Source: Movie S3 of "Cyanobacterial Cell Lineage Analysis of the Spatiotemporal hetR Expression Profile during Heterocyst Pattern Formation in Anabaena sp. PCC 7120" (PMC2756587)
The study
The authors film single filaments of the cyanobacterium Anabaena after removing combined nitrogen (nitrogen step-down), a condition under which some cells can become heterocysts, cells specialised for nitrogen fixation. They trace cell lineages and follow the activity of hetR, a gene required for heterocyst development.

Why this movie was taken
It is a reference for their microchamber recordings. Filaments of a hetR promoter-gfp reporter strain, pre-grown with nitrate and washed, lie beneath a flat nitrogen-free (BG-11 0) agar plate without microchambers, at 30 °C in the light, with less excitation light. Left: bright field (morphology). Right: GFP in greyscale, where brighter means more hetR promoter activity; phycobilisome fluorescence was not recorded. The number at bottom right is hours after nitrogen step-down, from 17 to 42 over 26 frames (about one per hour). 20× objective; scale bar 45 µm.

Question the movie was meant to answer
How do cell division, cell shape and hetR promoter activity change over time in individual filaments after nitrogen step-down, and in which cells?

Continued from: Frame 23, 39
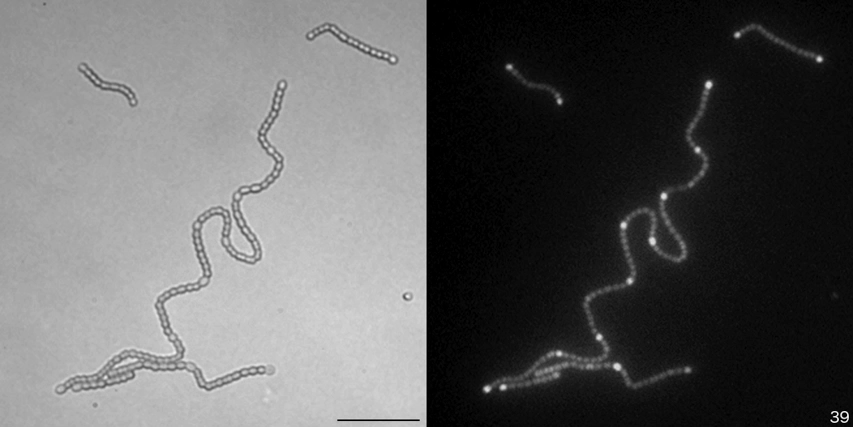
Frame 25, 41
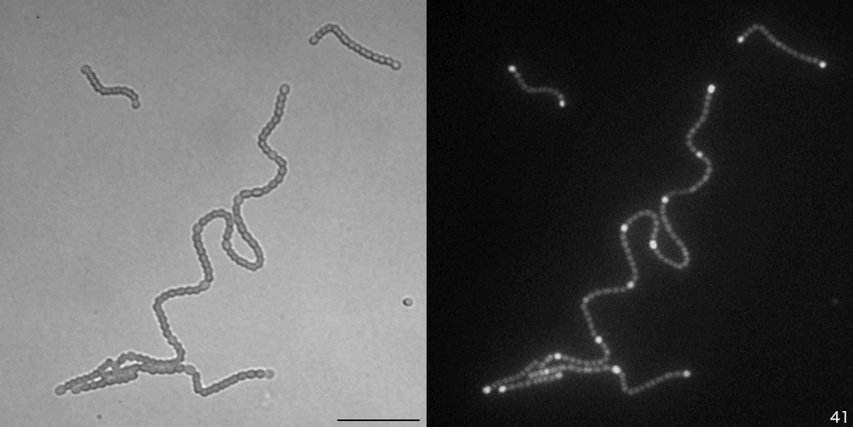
The selected cells are moving from competition into differentiation, while broken or damaged ends are choosing new ones. In the long filament the same cells lead in hetR reporter signal, and with focus making vegetative cells dark, the interior proheterocyst, both loop cells, the upper-bend cell and the cell at the base of the arm remain wider and paler than their neighbours. This fits proheterocyst development with probable pigment loss, though neither envelope nor nitrogenase can be confirmed.

The living neighbour of the ghost has kept brightening, by about a third since 39 h, and now holds more than twice the GFP of cells further along the arm. It has not rounded up, but this is what replacement after release from inhibition would look like. In the shorter filament's contact-zone part, a cell a few places from the break has risen from unremarkable to among the brightest in two hours, and the end cell of the opposite fragment has also gained.

The long filament has now kinked so sharply in the contact zone, with what looks like a free end beside the next cells, that it has probably broken too. The separate filaments grow only slowly and bend more. Whether reserves or newly fixed nitrogen support this growth is unknown.

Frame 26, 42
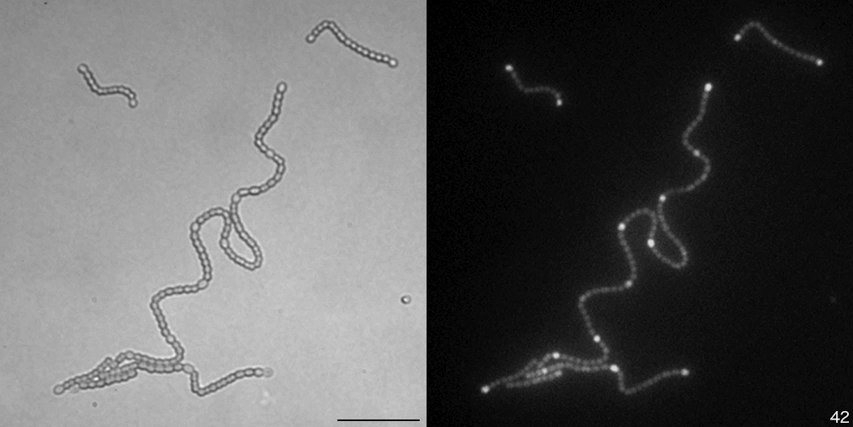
The system has probably lost a second advanced end cell while the interior pattern holds. Where the two chains lie side by side, the bright inner terminal cell of the shorter filament, now the end of its broken-off fragment, has lost nearly all its GFP within an hour and is a pale ghost, while the long filament's terminal cell beside it stays bright. This repeats the loss at 38 h, so rupture or leakage is again likelier than hetR shutdown. The two lost cells were the two original ends of the same filament, suggesting that differentiating ends are fragile, but the other bright ends survive and the cause remains unknown.

The interior proheterocyst, both loop cells and the upper-bend cell keep their GFP and remain wider than their neighbours, without dividing. The newer candidate in the shorter filament and the neighbour of the first ghost also stay bright. Refocusing has paled every cell, so pigment loss cannot be judged. Growth is barely detectable over this hour, about 1% or less. By the end, spaced hetR activity has preceded lasting shape change in interior cells, but nitrogen fixation remains unproven.

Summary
An Anabaena filament divides labour along one chain. In this genus, nitrogen lack acts through NtcA to raise HetR, which amplifies itself, while PatS- and HetN-derived peptides restrain neighbours. At 17 h all cells looked vegetative, with weak, nearly uniform hetR reporter signal. From 18 to 24 h a few cells held about 1.5 to 1.9 times the typical level. Between 24 and 30 h at least three of these early leaders, one terminal and two interior, apparently divided, so they were not yet committed. From 28 to 33 h a later cell took and kept the lead, and others emerged far from it. The leader was clearly wider from 33 h and other selected cells by 35 to 38 h, so these are probably proheterocysts. By 37 h bright interior cells were separated by about 7-13 cells, with bright ends, and this pattern largely held to 42 h. Filaments more than doubled in length, fastest at about 5% per hour around 27 to 35 h and slowing to about 2% per hour or less by 40 to 42 h. Growth buckled the chains; the shorter filament broke by 35 h and the long one probably by 40 h. Two terminal cells became ghosts, by 38 and 42 h. Nitrogen supply was not measured.

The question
The movie answers this partly. Vegetative cells kept growing and dividing, and even bright candidates divided (27 and 30 h). hetR reporter signal went from nearly uniform (17 h) to uneven candidates (24 and 30 h), then to spaced interior cells plus filament ends (37 and 42 h). Reporter contrast preceded shape change: the interior leader stood out from 27-28 h but was convincingly broad only by 33 h, and the selected interior cells did not visibly divide afterwards. Stable GFP, refocusing and overlapping chains limit promoter timing, lineage tracing and cell shape. Mature heterocysts and nitrogen fixation are not shown.

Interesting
First, both ends of both small separate filaments are bright by 37 h, as are ends of the long one. A model of this genus explains terminal preference by inhibitor leaking out of the end cells (PMC9410556). The bias is clear here; the cause is a guess. After one bright end became a ghost, its neighbour rose from moderate to more than twice the level of cells behind it (38 to 41 h), and cells at or near the break in the shorter filament also brightened, as release from inhibition would predict. Cutting filaments by laser, in wild type and patS or hetN mutants, would test it.

Second, two GFP-bright terminal cells, the original ends of one filament, lost almost all signal within about an hour (38 and 42 h). Loss of contents is likely, a terminal weakness uncertain with two cases. The bright-field companion movie under flat agar also shows pale ghosts at or near a filament end late on, so such losses are not peculiar to this recording. A membrane-integrity dye, varied light dose and more filaments would test whether ends or light are to blame.

Third, early leaders could lose: the bend cell bright from 17 h became a pair by 27 h and faded only after 31 h, and the lower-third cell became a weaker pair by 30 h before one cell there, probably a descendant, rose again by 34-35 h. Division may reset a candidate by sharing out HetR. I am moderately sure, because GFP dilution and focus interfere. A destabilised GFP beside a constitutive reporter, with lineage tracing, would show when promoter activity really falls.

